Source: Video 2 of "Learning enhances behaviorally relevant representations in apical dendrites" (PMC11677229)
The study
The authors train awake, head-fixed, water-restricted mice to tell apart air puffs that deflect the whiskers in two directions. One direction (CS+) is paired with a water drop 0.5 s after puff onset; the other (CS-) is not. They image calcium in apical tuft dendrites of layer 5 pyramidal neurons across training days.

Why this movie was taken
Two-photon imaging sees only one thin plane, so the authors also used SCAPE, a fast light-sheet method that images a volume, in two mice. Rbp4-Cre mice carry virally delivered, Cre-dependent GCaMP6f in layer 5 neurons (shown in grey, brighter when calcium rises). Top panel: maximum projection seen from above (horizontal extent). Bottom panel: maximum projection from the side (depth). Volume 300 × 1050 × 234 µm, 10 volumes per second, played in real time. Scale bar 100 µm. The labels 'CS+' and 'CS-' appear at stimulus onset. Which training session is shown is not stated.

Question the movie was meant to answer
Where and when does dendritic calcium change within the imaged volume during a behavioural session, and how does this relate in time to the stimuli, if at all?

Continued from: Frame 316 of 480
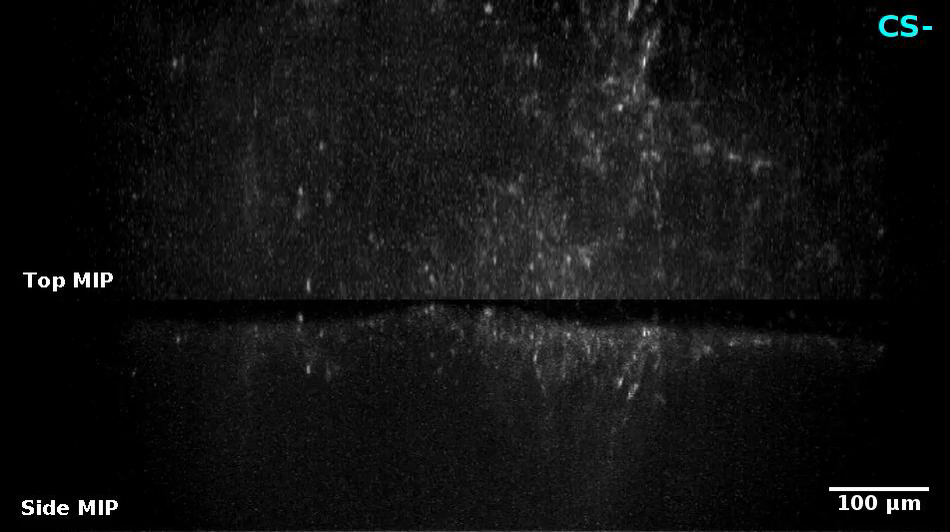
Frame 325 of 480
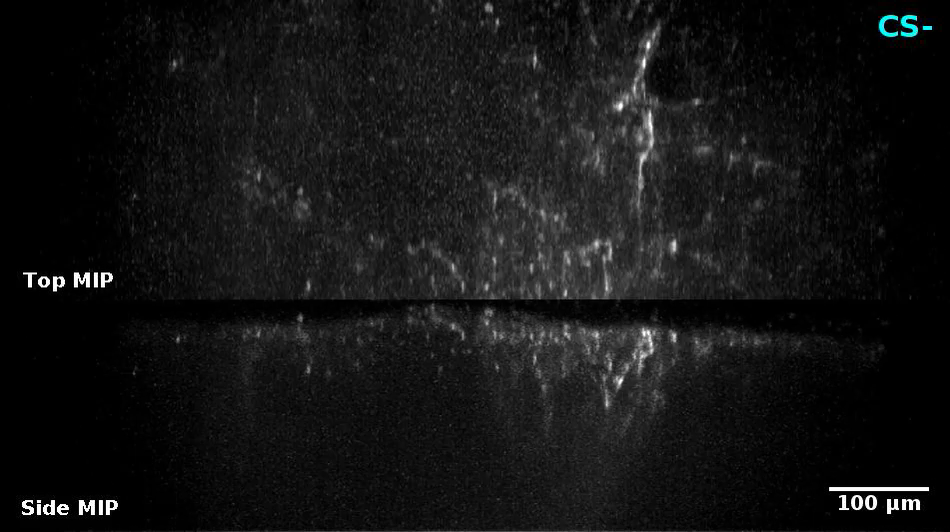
The CS- response spreads to its widest extent and concentrates into strong calcium events in a few layer 5 tufts, about 0.7-0.8 s after puff onset. The dendrite beside the vessel-like gap nearly doubles its signal within 0.2 s, going from broken segments to a nearly continuous length, then levels off. In depth, a process sloping down from the superficial band rises in step with it and looks continuous with it, so this is probably one neuron's tuft and stem sharing a cell-wide event. The climb over several volumes suggests repeated spiking or bursting, adding calcium faster than it is cleared.

Other cells follow different courses. The oblique branch farther out peaks at 0.7 s and is already fading at 0.8 s, while a hooked branch in the central cluster is still brightening. Fine beaded branches strengthen on the first cluster's side too. More of the tissue seen from above is active than at the height of the CS+ response, although its brightest branches are dimmer. A shared drive with cell-specific gain or duration would fit, as in the CS+ trial, but its source remains unseen.

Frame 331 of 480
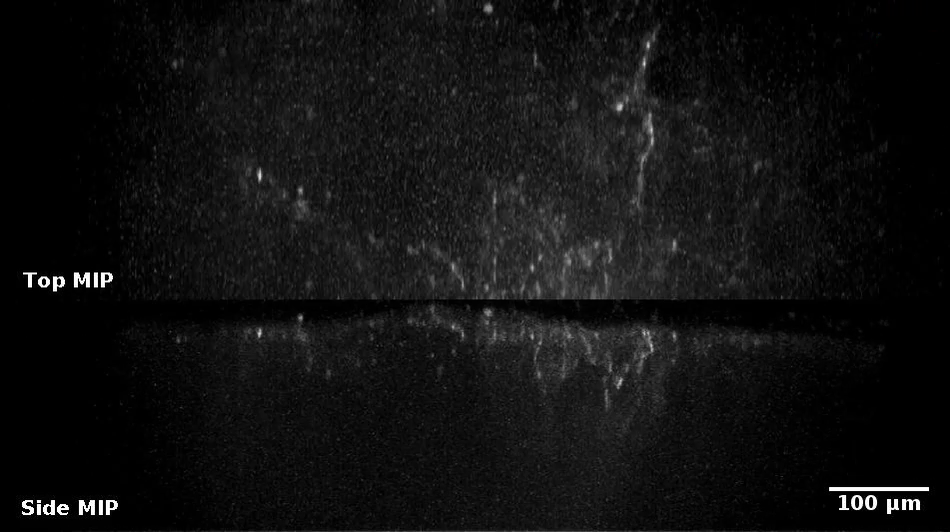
The strongest CS- responder is now clearing calcium, about one second after puff onset. The dendrite beside the vessel-like gap has lost nearly half its signal in 0.2 s, and its side branch and sloping deep process fade with it at the same rate. This shared decline supports one neuron whose bursting has stopped or slowed, at a pace consistent with GCaMP6f decay. A bright spot beside the dendrite lines up with the deepest surviving segment, so it is probably the stem diving away from the tuft. The forked arbor held its calcium near peak for about half a second after CS+, while this cell did so for only about 0.1-0.2 s; one trial each cannot tie that difference to reward.

The hooked branch and the segments farther out fade too. Meanwhile the beaded branch on the first cluster's side keeps brightening. A branch in the same place peaked about 1.0 s after CS+, so the same tuft may take part after both puffs. Some cells are therefore still being recruited as others finish, and recruitment spans much of a second.

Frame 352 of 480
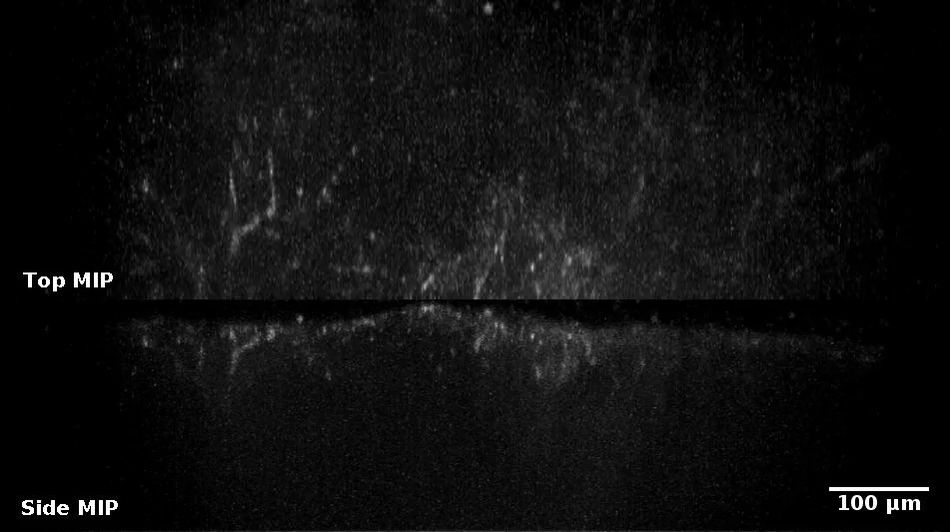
The layer 5 population passes activity from one tuft to the next in separate, brief events. The dendrite beside the vessel-like gap has largely cleared its calcium by about 1.3 s after CS- onset. A long oblique branch at the central cluster's near edge is then just emerging. It more than doubles its signal over the next 0.1-0.2 s, together with a stem sloping below it, then loses half of that within about 0.2 s. Stem and branch rising and falling together suggest one short, cell-wide burst without sustained firing. Short segments deeper in the cluster and a branch toward the first cluster flash with it, so they may belong to the same event.

As that branch fades, a forked arbor on the first cluster's side lights, two limbs joining a stem that slopes down from the superficial band, and it is still rising at 1.7 s. The beaded branch that was strengthening there has already faded. This staggered timing fits a sequence of individual bursts, driven by prolonged arousal, by unseen behaviour such as whisking or spontaneously, better than one synchronous sensory volley. The tail of a puff-evoked response cannot be excluded this early.

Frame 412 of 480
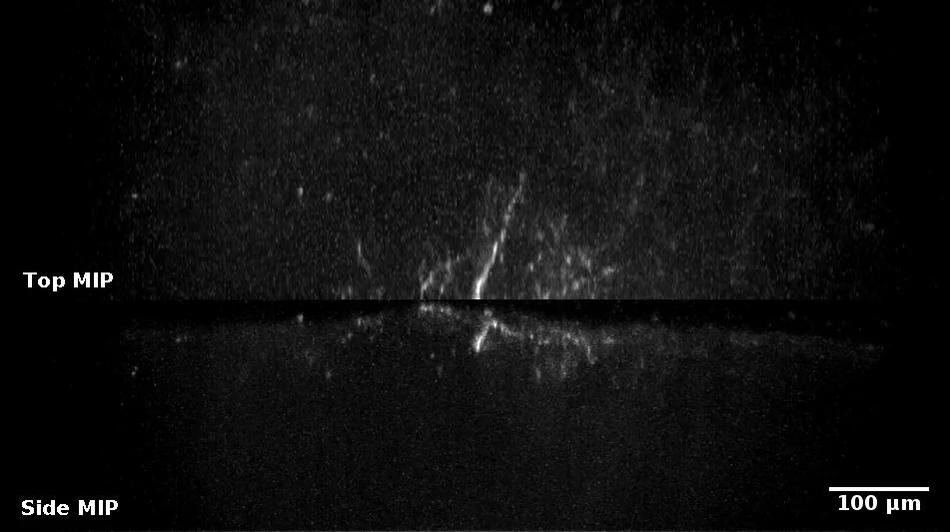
Layer 5 neurons keep taking turns in separate calcium events 1.7-3.7 s after CS-, with no new stimulus marked. The forked arbor on the first cluster's side peaks at about 1.9-2.1 s, with beaded superficial branches lit nearby. Its stem and a second lit stem at the volume's end slope toward a common point in depth, so they may feed one wide tuft. Arbor and stems then fade together and are nearly gone by 2.6 s, as expected if a burst has ended.

While it fades, several central-cluster branches and a hooked process below them become intensely bright at about 2.3 s, then lose half that signal within 0.2 s. A compact superficial spot flares with them but fades more slowly; it could be a local dendritic event or a branch clipped by the volume's edge.

After a lull at about 2.8-3.1 s, a shallow neighbour brightens first. The long oblique branch that fired at about 1.4 s then reappears with its sloping stem, peaks at 3.6 s and is already dimming at 3.7 s. Several of the same companion branches light with it, so a fixed set of dendrites is reactivated without a marked puff, favouring spontaneous bursting or unseen behaviour.

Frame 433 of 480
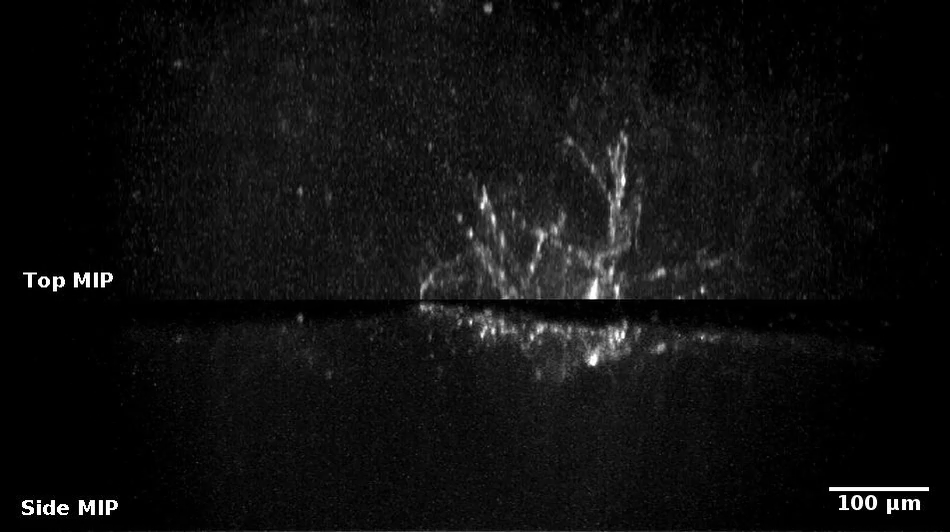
Layer 5 neurons switch from one clearing its calcium to a sudden burst shared across many branches, about 4.2-4.4 s after CS- with no stimulus marked. The long oblique branch and its sloping stem lose signal together over about 0.3 s, again as expected once one cell stops bursting, and the central cluster sinks to dim, diffuse activity by 4.1 s.

After this lull, beaded segments beyond the cluster and a short stem at its base begin to light at 4.2 s. Within the next 0.2 s a multi-limbed arbor, paired beaded branches and a forked branch nearer the first cluster become intensely bright, as does a deep stem. The stem lies beneath the arbor's base, so they probably belong to one neuron in a cell-wide event. The separate branches suggest synchronized neighbours, though a single wide tuft is possible.

The long oblique branch does not visibly rejoin, so recruitment is selective. Steadier tissue may sharpen the branches, but hardly explains the stem's flare. Spontaneous network bursting or unseen behaviour remains likelier than the puff.

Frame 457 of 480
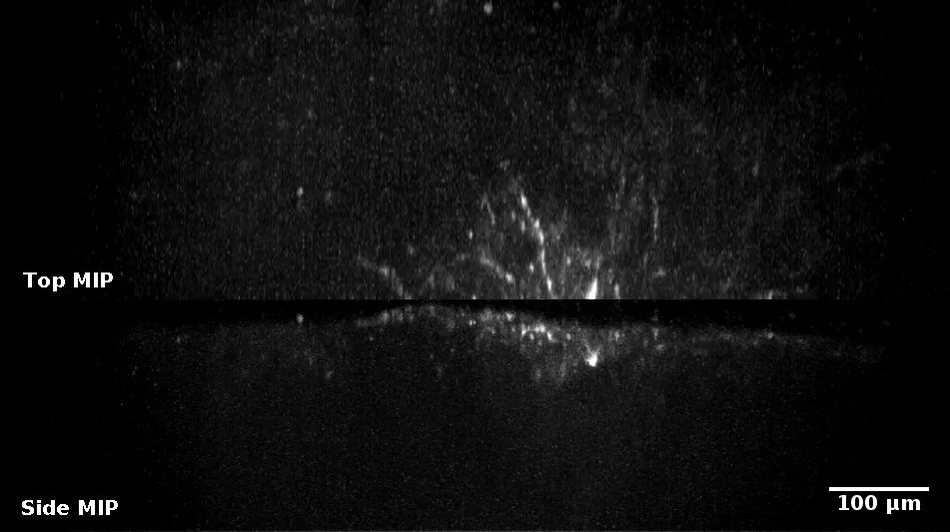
A group of layer 5 branches holds its shared burst for about 0.4 s, then clears calcium as other branches take over, 4.4-5.2 s after CS- with no stimulus marked. The multi-limbed arbor, paired branches and forked branch reach their peak together at about 4.5-4.8 s, probably through repeated spiking. The arbor and paired branches then lose about half their signal every 0.2 s. A beaded branch visibly joins the forked branch to the arbor's base, so these two at least probably belong to one wide tuft; the paired branches follow the arbor so closely that they may belong too, or to a synchronized neighbour. The deep stem outlasts the thin limbs, perhaps because thick dendrites clear calcium more slowly, though its peak reaches the display's limit.

Meanwhile, segments at the far outer edge brighten and then fade. In the last 0.2-0.3 s, a long thin branch in the central cluster, superficial branches toward the first cluster and a segment along the volume's far edge become distinct together. The round spots hold position, so sideways drift is a poor explanation, though a small depth shift could contribute. Such turn-taking fits ongoing spontaneous bursting or unseen behaviour.

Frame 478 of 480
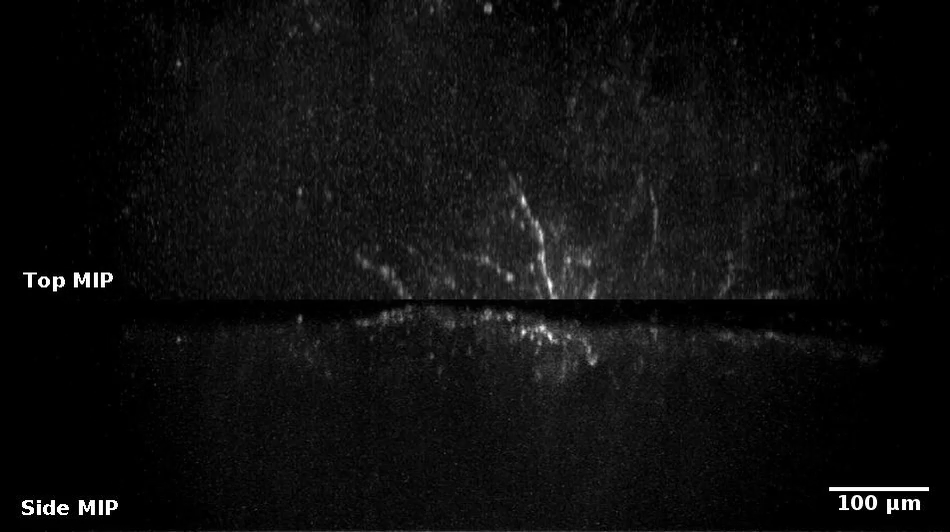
Layer 5 branches hand activity on once more, 5.2-5.9 s after CS- with no stimulus marked: one long branch sustains its calcium while the deep stem from the previous burst finishes clearing. The stem loses about half its signal every 0.3 s, more slowly than the thin limbs did, which supports slower clearance in a thick dendrite, though a few late spikes could also prolong it.

The long central branch becomes slightly brighter, holds for about 0.5 s, then dims at the very end, so repeated calcium entry probably balances removal. Its signal stays mostly in the shallower tissue, with only vague signal below. The branch runs off the volume's edge, so its trunk may simply lie outside. That is likelier than a tuft-restricted event, because in visual cortex almost all layer 5 tuft events also appear in the trunk and soma [PMC6974354].

An oblique branch toward the first cluster and a segment along the far edge hold and then dim with the long branch, suggesting one wide tuft or a shared drive, while faint dim processes appear briefly on the first cluster's side. A weak branch farther out emerges late. This activity again needs no marked puff, so spontaneous activity or unseen behaviour remains likelier than a delayed CS- response.

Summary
Layer 5 pyramidal neurons send apical trunks up to tufts beneath the pia. Strong tuft input and back-propagating spikes can admit calcium there, which GCaMP6f reports. Each volume is held for three frames, so the 480 frames last 16 s. They are almost certainly two 8 s trials joined at frame 241, each with its puff at 2 s. Individual tufts were already active before CS+. After CS+ (frame 61), branches across the volume began to take up calcium at about 0.4-0.5 s, close to when the water was due. A forked arbor with a deep stem climbed from about 0.9 s, peaked near 1.8 s, and cleared as a second wide arbor peaked near 2.4-2.5 s. Most signal had gone by 3.5 s, with weaker events after it. After CS- (frame 301), recruitment began at 0.2-0.3 s, peaked at 0.7-0.8 s, and the strongest dendrite had largely cleared by 1.3 s. Separate bursts followed until the end, including a strong shared one about 4.5 s after CS-, with no marked puff. Trunk and tuft usually brightened together, suggesting cell-wide events, probably bursts of spikes with dendritic calcium entry.

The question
The movie answers this partly. "Where" is clear: calcium rises mainly in superficial tufts scattered along the volume, often with deeper stems and trunks (frames 94-142, 325, 412-433). "When" is also clear: events occur before, soon after and seconds away from puffs. Activity rose within half a second of both CS+ and CS- (frames 73-88 and 307-325), which fits a puff-evoked component. The CS- response needed no water, while the late, large CS+ arbors came 0.4-2 s after the water was due, when reward-related tuft signals have been seen in another whisker task [PMC7001879]. The relation is still not settled, because strong bursts also arose without a marked stimulus (frames 352-478). With one trial of each, no licking or whisking record and an unstated session, coincidence cannot be excluded. Nor can the movie show selectivity for the rewarded puff or a learning effect.

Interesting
1. The forked arbor stayed near its peak for about 0.4-0.5 s and above half for about 0.9 s after CS+, longer than the strongest CS- dendrite. This could reflect prolonged bursting under sustained drive, perhaps reward- or arousal-related. I am fairly sure of the plateau, unsure of its cause. Repeated trials with reward omitted, licking and pupil recorded, and a voltage indicator would test it.

2. The same sets of branches fired repeatedly. The forked arbor and outer dendrite lit together at the CS+ label, in the large response and again 4 s after CS+; a long oblique branch and its companions fired about 1.4 and 3.6 s after CS-. Each set is probably one wide tuft, or a tightly coupled group. Confidence is moderate. Sparse labelling with tracing to the soma would decide.

3. Tufts took turns, one filling while another cleared (frames 115-127, 343-370, 450-463). Shared input with cell-specific gain, or local inhibition, could produce this. Turn-taking is moderately certain; the mechanism is a guess. Long recordings could compare event order with shuffled data, with whisking tracked and dendrite-targeting somatostatin interneurons silenced.

